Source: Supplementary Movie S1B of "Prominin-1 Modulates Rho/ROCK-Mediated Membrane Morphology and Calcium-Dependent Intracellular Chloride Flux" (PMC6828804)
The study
The authors overexpress the five-pass membrane protein Prominin-1 (Prom1/CD133) in cultured human retinal pigmented epithelium-derived cells (hTERT-RPE1) and ask what it does to cell morphology, and through which parts of the protein and which signals.

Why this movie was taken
It is part of the first description of living cells overexpressing Prom1; a companion movie (S1A) shows control cells. Cells were transfected with a Prom1 expression plasmid and filmed from 24 h after transfection. The single greyscale channel is fluorescence, most likely Prom1 fused at its carboxyl terminus to YFP (the tag is not restated for this movie), so brightness reports where the tagged protein is; untransfected cells would not be visible. One panel, wide-field deconvolution microscopy most likely (DeltaVision). The text gives snapshots every 5 min for 2 h, which fits the 25 frames; no clock is printed. Scale bar 10 µm, printed in the first frame.

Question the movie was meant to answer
How do the shape, surface and position of Prom1-overexpressing cells change over time, and where in the cell is the tagged protein?

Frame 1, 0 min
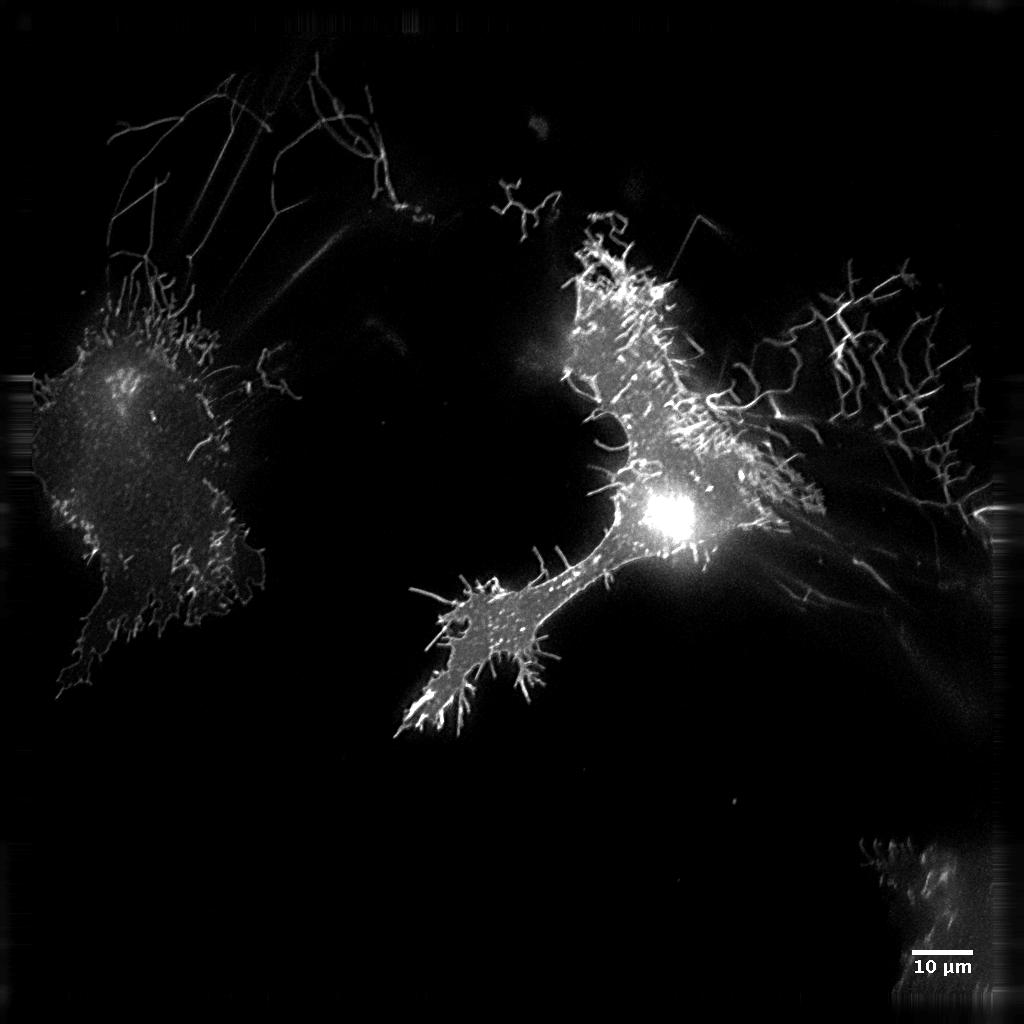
Prominin-1 (Prom1) is a five-pass, cholesterol-binding glycoprotein that, in other epithelia and stem cells, concentrates in microvilli and other curved plasma-membrane protrusions. RPE1 cells are adherent and migratory: actin extends their edges, adhesions grip the substrate, and contractility pulls the rear in, often leaving retraction fibres. The experiment asks what excess Prom1 does to this membrane and to cell shape and movement.

About a day after transfection, the cells already carry abundant protrusions. Tagged Prom1 marks the surface and is especially bright along them. The central cell, the strongest expresser here, is drawn out over roughly 90 µm, with a narrow neck leading to a spread arm whose edge bristles with thin projections a few micrometres long, some of them branched. A saturated mass in the cell body is probably Prom1 in the Golgi or endosomes beside the nucleus, while small puncta in the arm could be vesicles or short protrusions seen end-on.

Long, kinked, branching threads extend tens of micrometres beyond this cell and its dimmer neighbour, and one small branched piece is joined to the central cell, if at all, only by a faint, out-of-focus strand. These could be retraction fibres left by earlier movement or actively extended processes; one frame cannot distinguish them, nor show which way the cells are moving. The dimmer neighbour has protrusions too, so they are not confined to the brightest cell.

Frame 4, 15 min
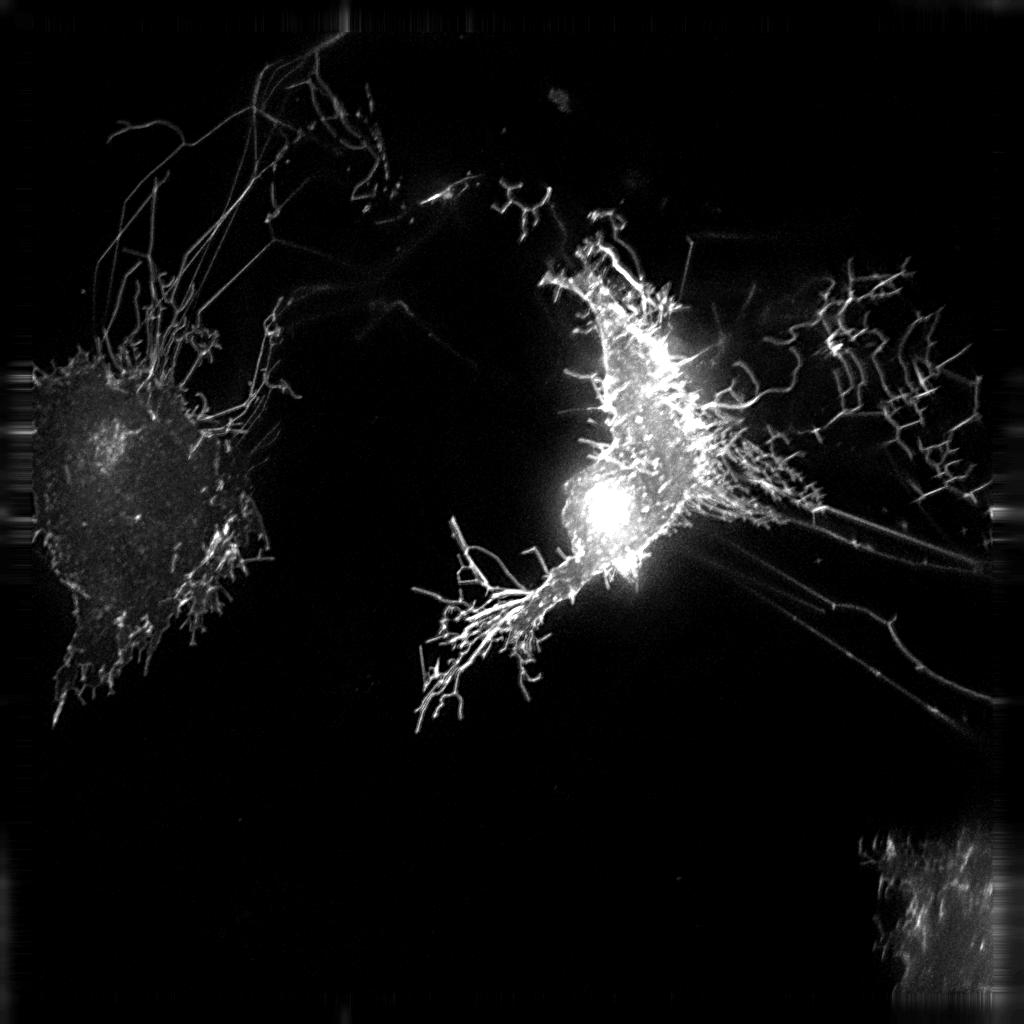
The central cell is pulling in its spread membrane while leaving protrusions stuck to the substrate, so many of its "protrusions" are retraction fibres. The arm still has a sheet at 5 min, but by 10 min it has collapsed into a fan of long, partly branched fibres. Several tips stay where the old edge lay, so they were exposed by withdrawal rather than pushed out. Actomyosin contraction pulling against remaining adhesions probably drives this. One group on the arm's flank behaves differently: by 10 min its fibres converge on a point about 6 µm beyond their old tips, and by 15 min that point is farther out. These were extended, or drawn outward by something unseen.

The perinuclear Prom1 mass shifts about 10 µm toward the arm, while the lobe opposite the arm narrows and the far flank pulls in among fibres. With the arm itself retracting, this is repositioning during contraction, not clear migration led by the arm.

The neighbour's perinuclear patch also moves about 10 µm, away from its long threads, favouring a trailing origin for them. The branched network beyond the central cell's flank, joined to it by only a thin curled thread, stays put, as substrate-bound remnants would. One far thread becomes a row of Prom1-positive dots, probably a membrane tube beading or breaking.

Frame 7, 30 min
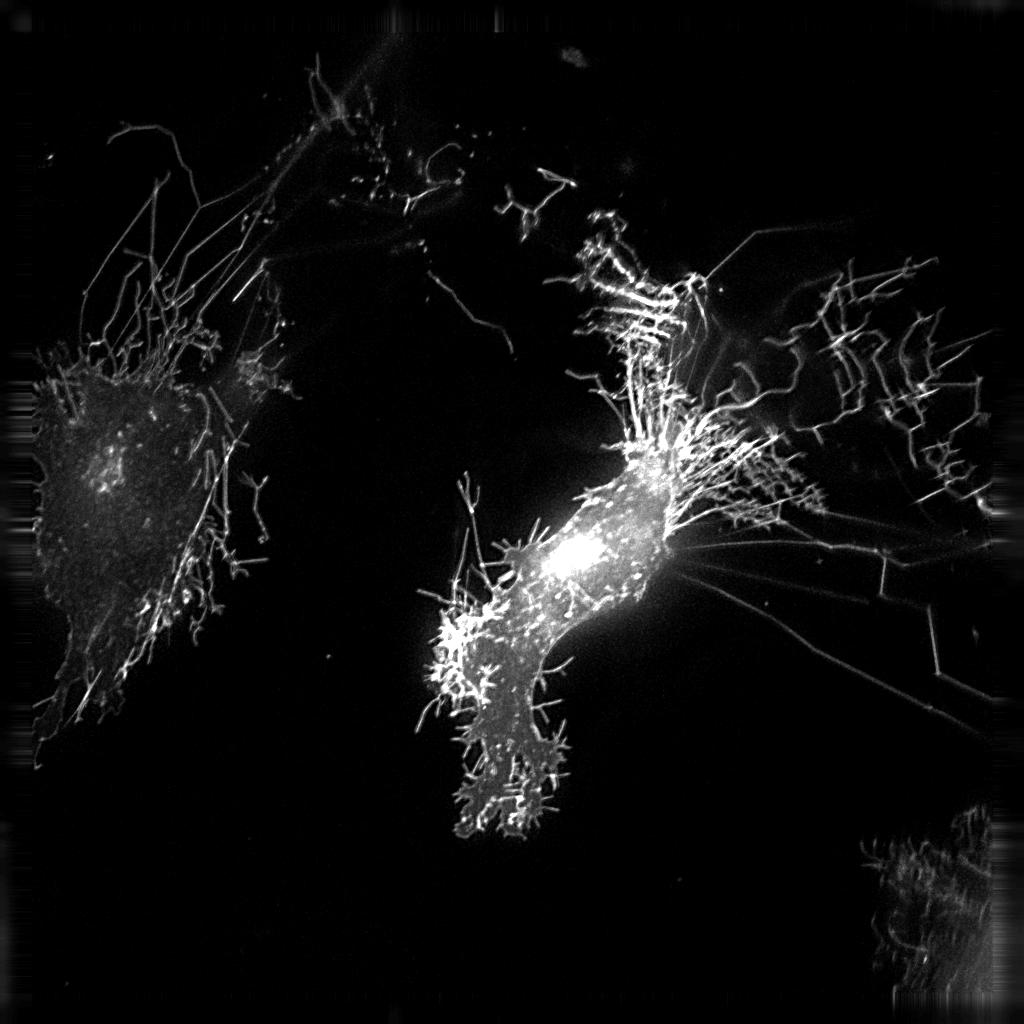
The central cell has turned its contraction into directed movement: its front re-extends as its rear pulls in. By 20 min the collapsed arm puts out a fresh sheet beside its old fibres, and the sheet advances at roughly 2 µm/min. The neck widens as the body follows, and the perinuclear Prom1 mass stretches and moves another 10 µm or so the same way. This revises my earlier reading: the arm does lead, after a pause. Actin polymerisation probably drives the sheet.

The opposite lobe withdraws about 30 µm, mostly by 25 min, leaving a dense fan of branched fibres along its former outline. The small branched piece beyond this lobe loses its faint strand after 20 min and becomes a true remnant. The new sheet is dimmer than the short, branched projections already lining it, so not every protrusion is a rear remnant. Nor are all the long ones: the forked thread on the arm's flank lengthens, its tip moving another 7–8 µm outward while the cell body goes the other way. A retraction fibre with a fixed tip would not do this.

Long side threads swing and straighten between fixed points, as tethers under tension would. Near the neighbour, more threads now end as Prom1-positive dots, supporting breakage of stretched membrane tubes.

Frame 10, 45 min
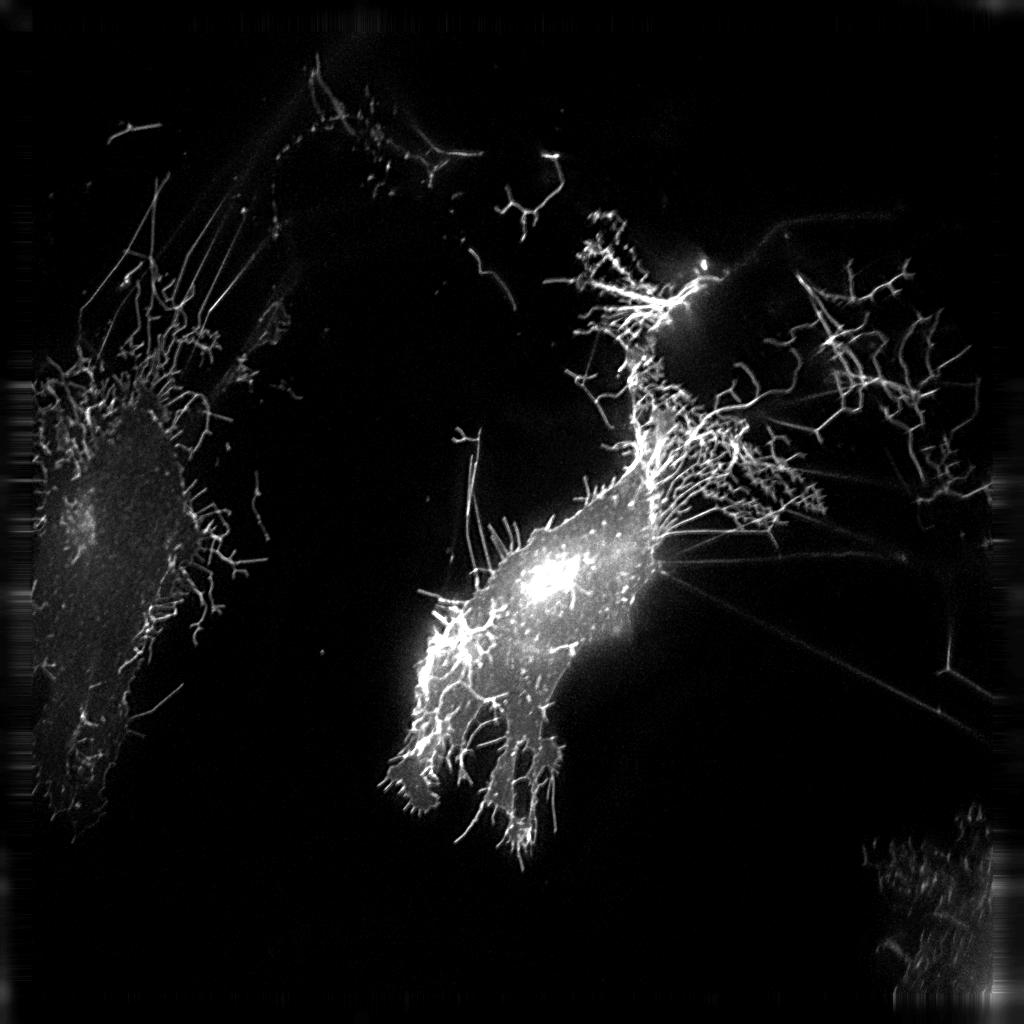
The central cell keeps moving the same way, but its single leading sheet gives way to competing lobes. From 35 min clefts and holes open in the sheet, and by 45 min it is split into narrow fingers whose tips have barely advanced. Meanwhile a second lobe grows out of the fibre-rich flank beside it, over ground held by the collapsed arm. Probably actin polymerisation has shifted sites while adhesions hold the first sheet's tips. The perinuclear Prom1 mass follows more slowly than before.

At the rear, straight parallel fibres turn into a curled, tangled strand, as membrane tubes would on losing tension, so some anchors or connections have probably let go.

The neighbour also extends forward; its perinuclear patch shifts again, and its receding back and flank expose branched fibres. One of its long threads loses its middle portion by 40 min, leaving the far end in place. This is the clearest case yet of a cell tether becoming a detached, Prom1-bearing remnant.

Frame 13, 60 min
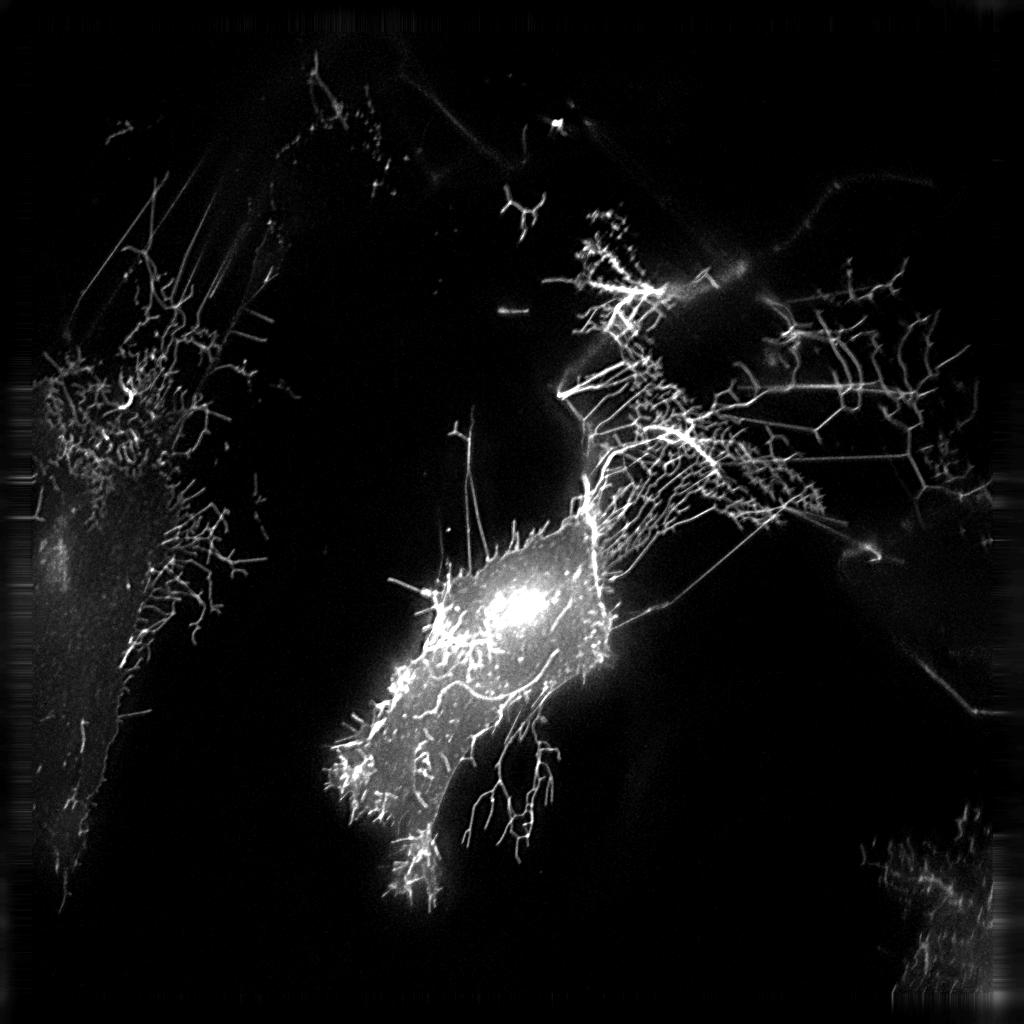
The central cell resolves the contest between its lobes: the second becomes the front and the first is abandoned. The first lobe's fingers thin at 50 min, and by 60 min they are bare branched fibres with tips near their old positions. The second lobe first reaches forward as a narrow strip, then fills out into a broad sheet, so direction probably shifts as actin assembly concentrates there. A long Prom1-bright thread now lies across this sheet, suggesting that the cell spreads over or under its older protrusions.

The rear pulls away from its fibre fan along a taut, bright edge, and the perinuclear Prom1 follows the new front. The neighbour also advances, leaving dense fibres behind.

Remnants are not simply inert, as I implied earlier: several shorten or vanish, side threads are lost or redirected, and fan fibres bend toward a point away from the cell. Faint moving edges there suggest that untransfected or dim cells are tugging on them, and perhaps picking up tagged membrane.

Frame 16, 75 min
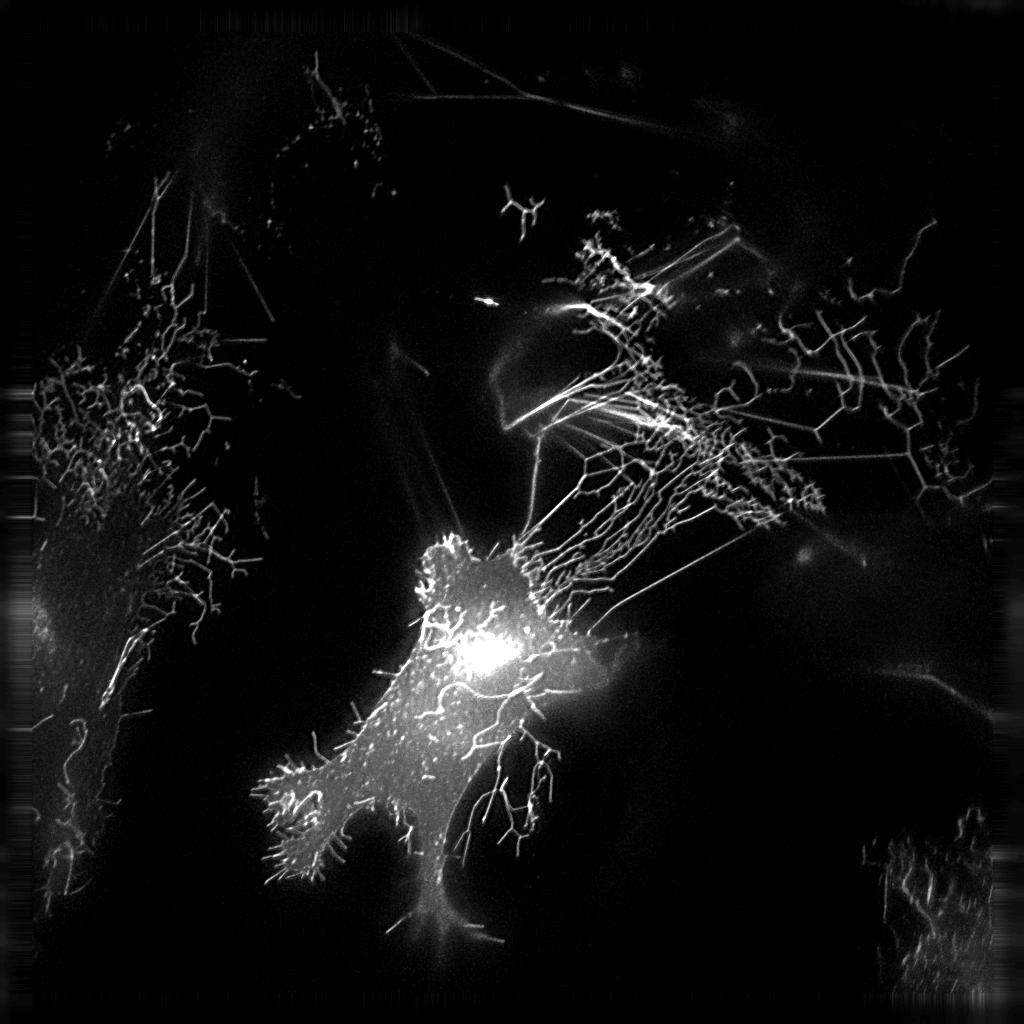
The central cell keeps advancing, but its front divides again, so the contest between lobes that I called resolved was only paused. At 70 min a gap opens in the leading sheet. By 75 min it is a smooth arch between a bristly, widening lobe and a narrow arm with a fanned, blurred tip. Concave edges like this usually mean contractile tension between separated adhesion sites. A dim, out-of-focus sheet also extends from the flank, probably membrane lifted off the substrate.

The body follows: the rear loses its taut bright edge and shortens, the fibre fan lengthens, and perinuclear Prom1 moves about 10 µm forward. The curved thread beneath the front keeps its fixed end while the cell moves, favouring spreading over a substrate-bound remnant.

Fan fibres are drawn roughly 10 µm farther into a straight bundle meeting a faint curved edge, and others now converge on a second point. This strengthens the case for dim or untransfected cells pulling on them; uptake remains unproven. The long thread behind the rear changes too: between 70 and 75 min it blurs out of focus and its visible far end moves about 10 µm outward, as if it had lost its anchor and was being lifted or drawn away.

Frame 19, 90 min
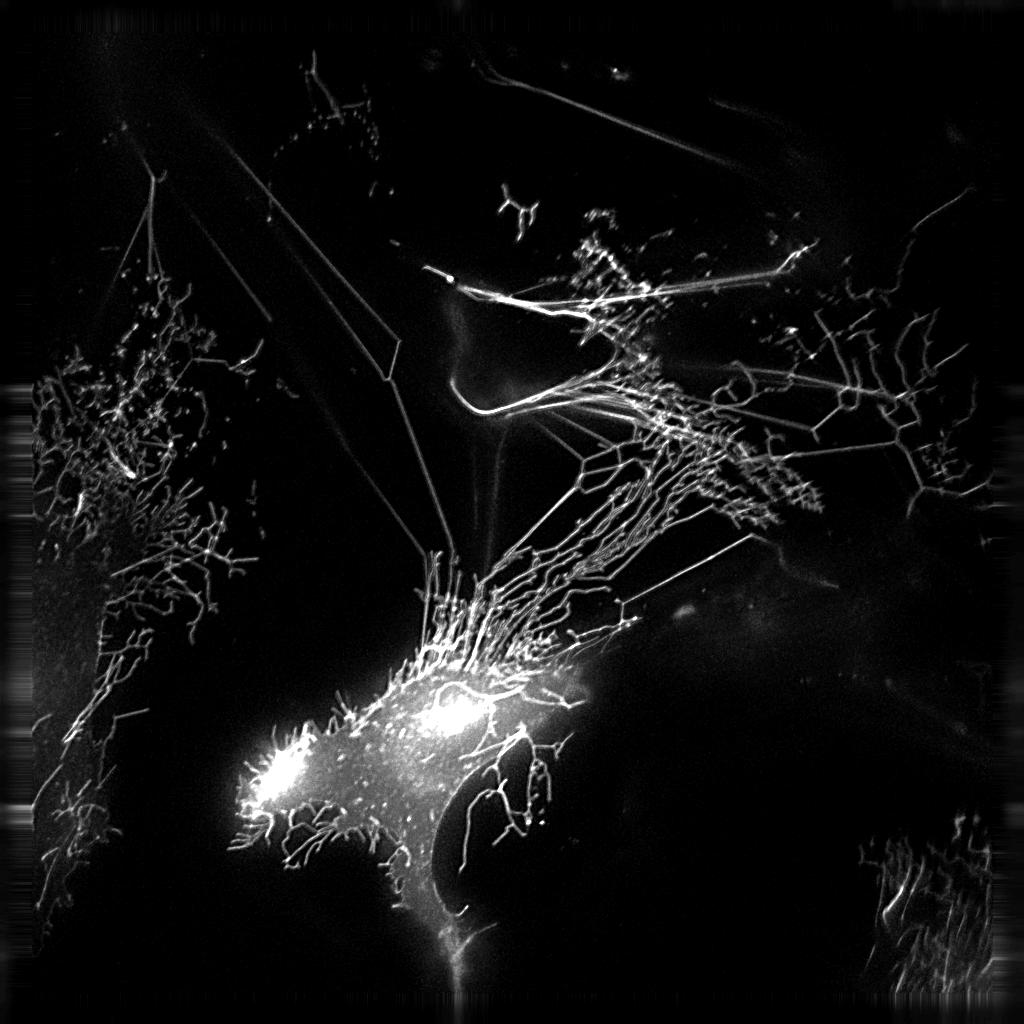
The central cell completes another rear retraction: its back lobe narrows at 80 min, exposes upright fibres along its old outline at 85 min, and by 90 min has collapsed to an oblique bristly edge. Perinuclear Prom1 follows, mostly in the last five minutes. This probably reflects contraction after rear adhesions weakened, with the adherent fibres left behind.

The front contest turns too. The bristly lobe I described as widening is now contracting: one margin withdraws into branched fibres while an intense Prom1 signal builds inside it from 80 min. This probably reflects folded, thickening membrane, although vesicle accumulation could look similar. The narrow arm thickens at its base and extends slightly, so it may be taking over as the front. The dim flank sheet shortens.

The neighbour moves largely out of the imaged field between 75 and 90 min, exposing a dense carpet of branched fibres over ground its body covered.

Fan bundles are pulled farther in opposite directions, one curving along a faint moving edge, strengthening the case for pulling by dim or untransfected cells. The long rear threads can now be followed more than 60 µm toward a faint area far behind, so they have been drawn out or come into focus. Two meet at a junction that moves over 20 µm away from the cell between 85 and 90 min, as membrane tubes merging from their roots would.

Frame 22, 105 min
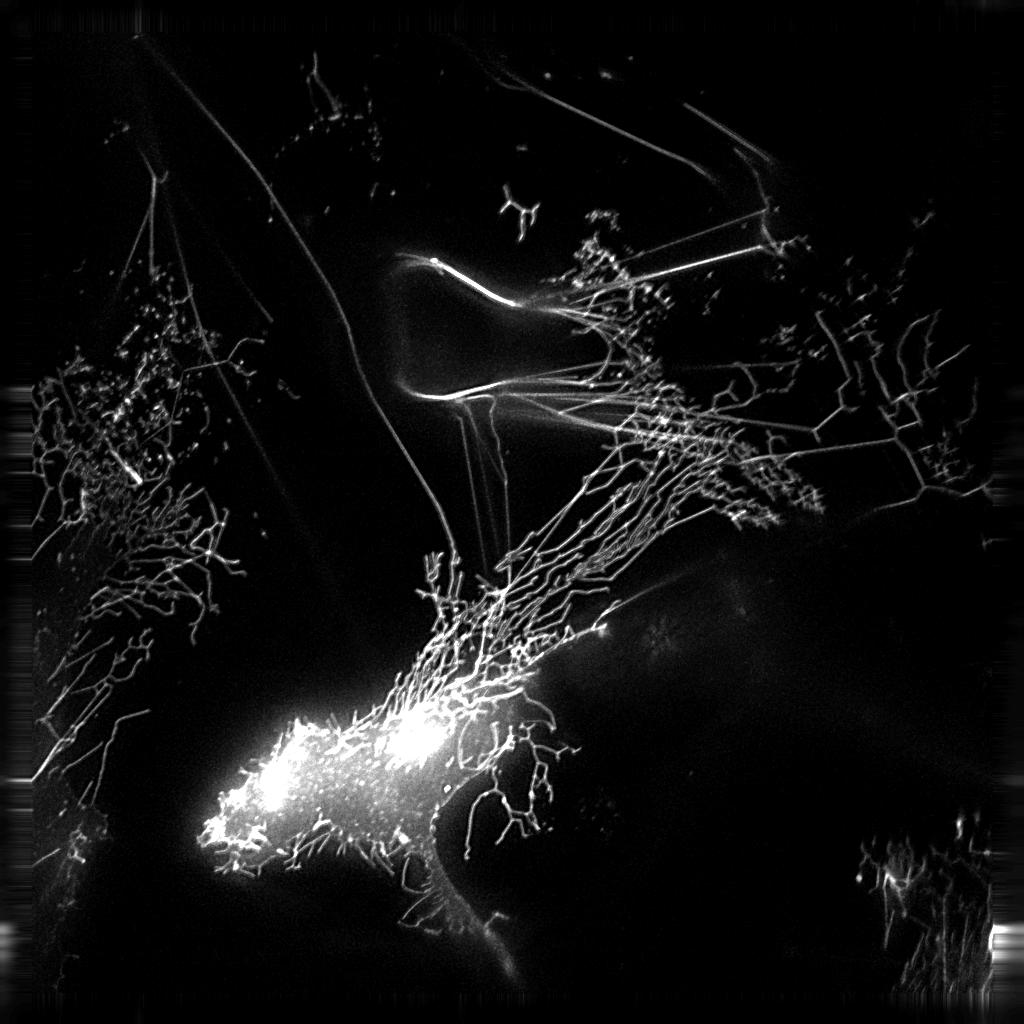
The central cell commits to the bristly lobe as its front and withdraws the narrow arm, overturning my suggestion that the arm was taking over. The lobe barely advances until 95 min, then pushes out thin projections and fills out behind them into a broad, ruffled front. Its intense Prom1 mass stays nearly in place as new membrane extends past it, so this looks like renewed protrusion after contraction, probably driven by actin. The arm meanwhile thins, exposing curled fibres along its flank, and its out-of-focus tip swings sideways. The perinuclear Prom1 follows the lobe by several micrometres as the rear pulls off its lengthening fibres.

In the fan, the two bundles now flank a faint, cell-like outline moving away from it, the strongest evidence yet that a dim or untransfected cell drags them.

The two rear threads whose junction was moving away from the cell are a single thread by 95 min, so they more likely merged along their length than broke apart. That thread then bends into a smooth bow, having lost tension or been pushed sideways. Another thread, kinked where it met the rear fibres at 95 min, has come free of them by 100 min and runs straight toward the cell's flank, probably because an anchor failed.

